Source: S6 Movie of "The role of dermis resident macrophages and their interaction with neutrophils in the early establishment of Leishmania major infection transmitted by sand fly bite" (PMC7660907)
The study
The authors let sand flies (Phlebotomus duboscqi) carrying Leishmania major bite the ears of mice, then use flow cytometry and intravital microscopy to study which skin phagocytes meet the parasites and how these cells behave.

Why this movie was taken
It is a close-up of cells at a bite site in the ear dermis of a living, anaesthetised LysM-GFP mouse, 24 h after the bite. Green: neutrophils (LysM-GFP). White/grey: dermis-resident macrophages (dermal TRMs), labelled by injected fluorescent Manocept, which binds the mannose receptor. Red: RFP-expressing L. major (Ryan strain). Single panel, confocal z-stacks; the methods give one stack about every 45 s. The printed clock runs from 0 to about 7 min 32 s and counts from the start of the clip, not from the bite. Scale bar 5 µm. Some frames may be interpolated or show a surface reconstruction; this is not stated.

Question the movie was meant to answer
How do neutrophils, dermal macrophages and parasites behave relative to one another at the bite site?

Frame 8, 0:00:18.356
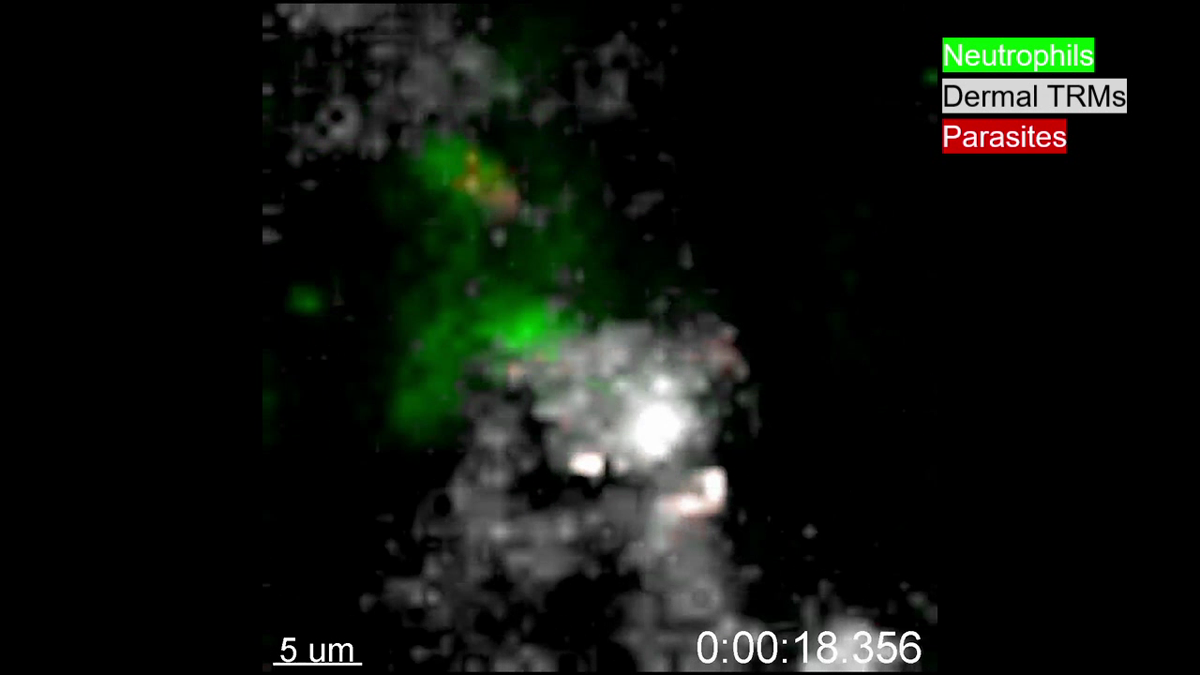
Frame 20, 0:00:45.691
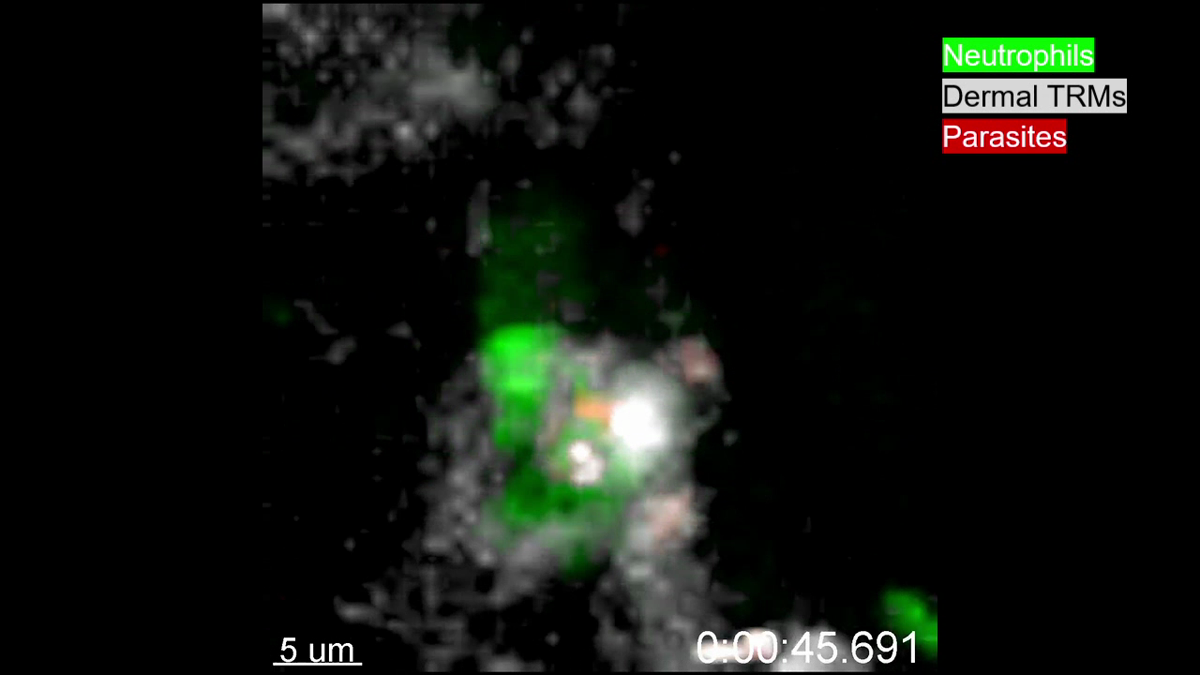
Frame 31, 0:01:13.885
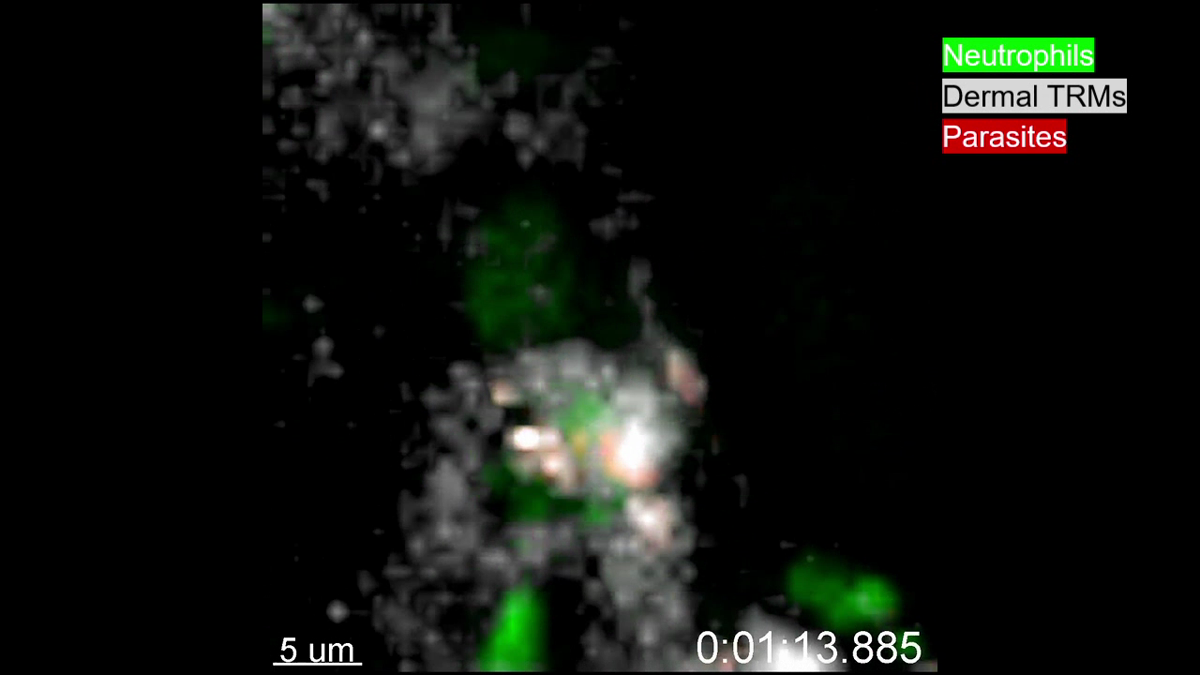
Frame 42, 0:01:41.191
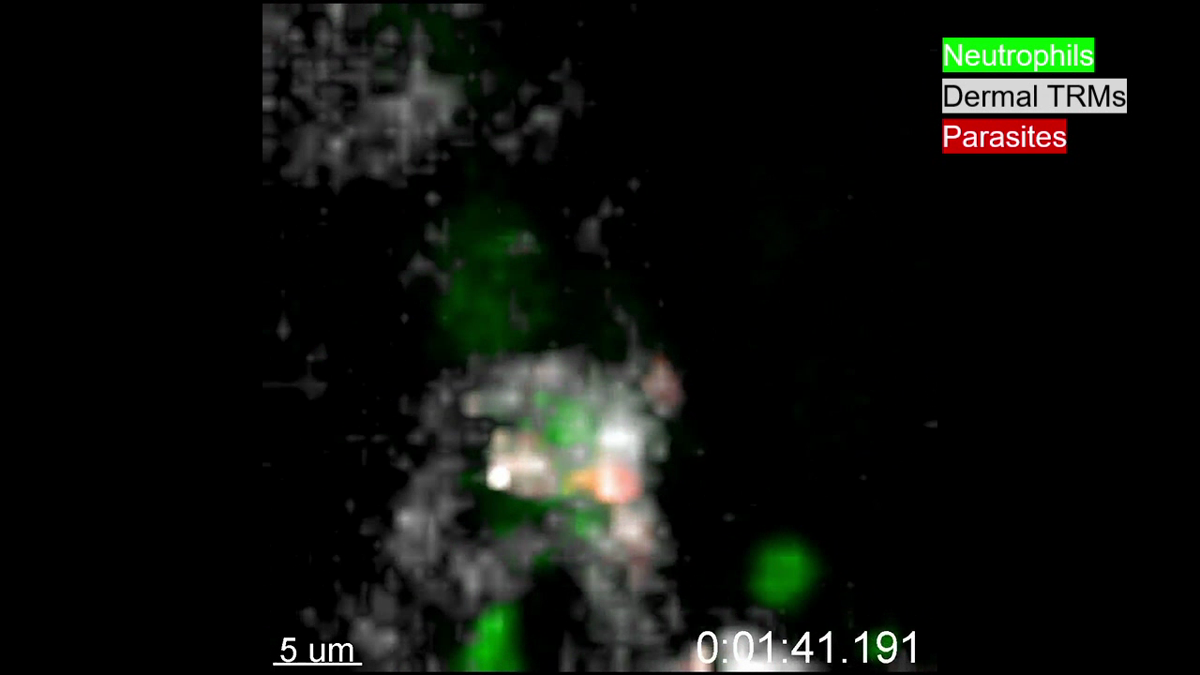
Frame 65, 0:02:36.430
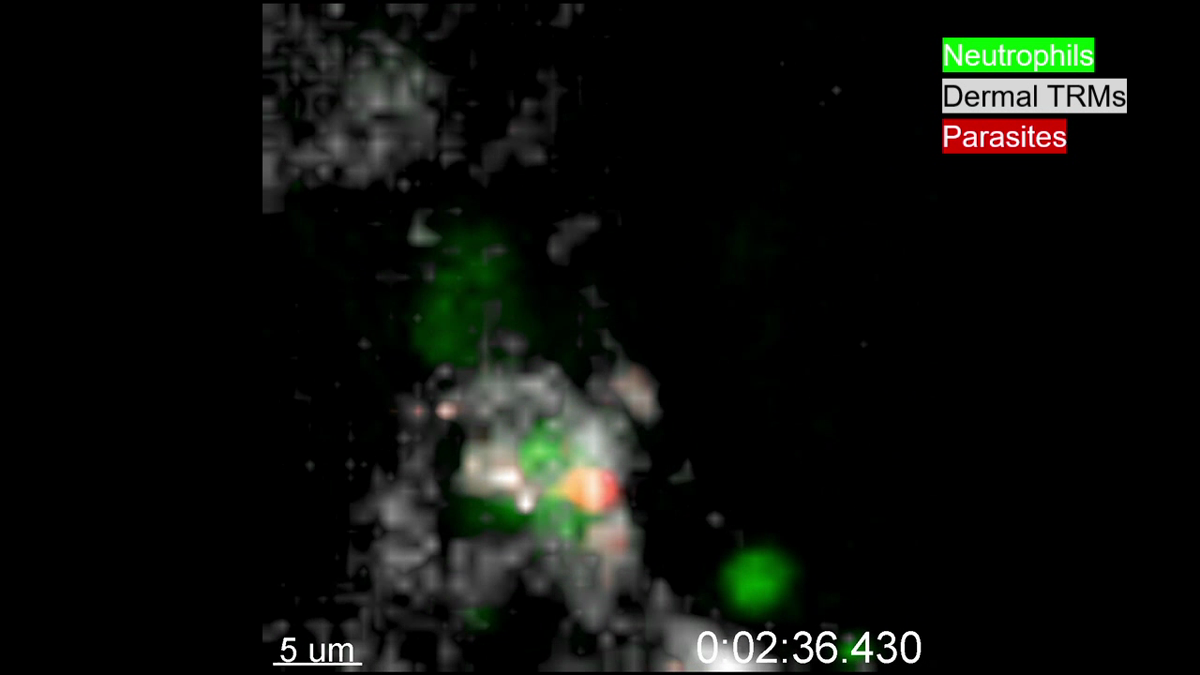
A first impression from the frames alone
The parasite's carrier may be a dim neutrophil that stayed, while the bright neutrophil that left was a bystander. Seen: at 0:36 the RFP rod lies at the edge of broad, dim LysM-GFP. The compact bright lobe at 0:45-1:04 holds no clear RFP and leaves by 1:14. Dim LysM-GFP remains next to the RFP from about 1:04 to 6:45 and fades only after 7:04. Inference: the apparent handover near 1:00 may be a bright uninfected neutrophil passing, while the dim infected neutrophil, or its remains, parks at the macrophage with its cargo. The parasite would then lose its neutrophil partner only around 7:04-7:31. This changes the notes' order, in which the neutrophil leaves by 1:14 and the parasite stays behind. Low GFP in the carrier could reflect early death, partial acidification, depth, or a LysM-low cell such as a monocyte; LysM-GFP is known not to be strictly neutrophil-specific.

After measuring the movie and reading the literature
Parasite's neutrophil stays at macrophage; bright part disappears
In this one event, green neutrophil signal stays beside the parasite in the macrophage for about six more minutes, as the paper itself shows, while a brighter green portion vanishes early; the movie cannot show whether that portion was a second, uninfected cell or part of the same one.

What could not be tested comes first: raw z-stacks, Ly6G and Annexin V are unavailable, so the number of cells, their identity and their death are open. All statements concern one event.

The first reader proposed two neutrophils: a dim infected one that parks at the macrophage and a bright bystander that leaves. I separated the display colours by subtracting the white label and used the 50 distinct stacks.

The timing is largely right. A bright GFP lobe sits 5-6 um from the parasite at 0:45 and 1:04 and is gone one stack later. The total loss near the parasite is 47%, 28% or 19% depending on how much white is subtracted, while a reference neutrophil also fell 15%; the complete loss of the brightest pixels is clear. A GFP body brightens at the lower edge, but it was already there, unconnected to the lobe, at 1:04, so an exit was not traced. Other GFP stays beside the parasite until about 7:00, then falls by half.

The division into a dim and a bright cell is not established. The peak of the retained GFP later lies near that of a free neutrophil (medians 138 and 149). However, the apparent overall brightening depends on the subtraction and I do not claim it. Parasite and bright spot form one projected body in 2 of 6 early stacks and are weakly linked in 4 of 6. One lobed cell or two touching cells both remain possible.

In S5 the carrier is also dimmer than other neutrophils, but there its GFP mostly goes and the parasite stays. Matching millisecond clocks suggest that S5 and S6 may be one recording.

The paper already reports that the neutrophil is engulfed with its parasite. Fig 4B outlines GFP around the parasite at 0:27, 0:55, 7:13 and 7:31. The carrier that stayed is thus the authors' conclusion, and complete loss of the partner by 7:31 is not supported, although GFP does fall. Their single surface is not proof of one cell: at 0:55 it appears to include a dim patch that was present before the parasite came. The loss of the bright lobe falls between their panels.

Earlier work found reduced eGFP in dermal DCs that had captured infected neutrophils, and sorted infected neutrophils as eGFP-high.

Retention of carrier material is likely (about 70%), a separate bright bystander possible but unproven (about 30%; as a new finding 22%). What is left as new is small: one lost lobe, cause unknown. Raw z-stacks between 0:45 and 1:14 would decide.

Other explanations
Bright uninfected bystander plus separate infected cell (about 30%). For: weak link in 4 of 6 stacks; bright lobe 8.4 um from the RFP at f8; separate GFP body at the lower edge. The implied speed, about 0.7 um/s, lies within the paper's Fig 2D range. Against: joined at f12 and f16; the lower body is already present and unconnected at f27, so it may be a third cell.

Whole carrier leaves; residual green is bleed-through or macrophage autofluorescence (about 15%). For: raw green partly follows the white label. Against: GFP in the macrophage area was about 1.0 before arrival, when white was strongest, and 6-10 later (fixed boxes).

Dim carrier from death, acidification or low LysM expression: untested. Late peaks near the reference argue against a fixed low level; depth and mixing with white suffice. S5's dim carrier is evidence for it.

Loss of the neutrophil partner at 7:04-7:31 (about 20%). For: local GFP falls by about half, under two unmixings, more than the reference. Against: Fig 4B still shows and outlines GFP around the parasite at 7:13 and 7:31.

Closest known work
Nearest: PMC7660907 (opened), the same event: carrier engulfed with its parasite. New beyond it: only that a bright GFP portion is lost at 1:04-1:14 between its panels, cause unknown.
PMC3280984 (opened, passages): infected LYS-eGFP neutrophils are more often Annexin V+ (53% v 19%) and are captured by dermal DCs, in which eGFP is reduced; 90% of RFP+ cells were eGFP-negative 4 h after injection. Same: GFP lower after capture. Differs: DCs, needle, flow cytometry, hours. Infected neutrophils were sorted as eGFP-high, which speaks against intrinsically dim carriers, although the gate selects for it.
PMC8172142 (opened, passages): review citing the source for transfer by efferocytosis, and earlier imaging of parasites released by apoptotic neutrophils.
PMC2606057: tried, not available.

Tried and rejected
Fixed boxes with phase-correlation drift correction may be misplaced, so the GFP budget was redone in a circle centred on the RFP. Unmixing strength was varied: the early loss keeps its sign (47/28/19%) but not its size, and the later rise does not survive. The correlation of retained GFP peak with white label (r = -0.84) partly follows from subtracting blue, so it is not used as evidence. Saturation: at most 3.4% of pixels near the RFP. Reference neutrophil: fluctuates, falls at f27-31, no steep bleaching. Frames between stacks are repeats, not blends. f5 red contours are a colour-coding artefact. Tracing the lobe into the lower body failed. Printed clock (9 s) and methods (45 s) disagree, so speeds may be five times too high.

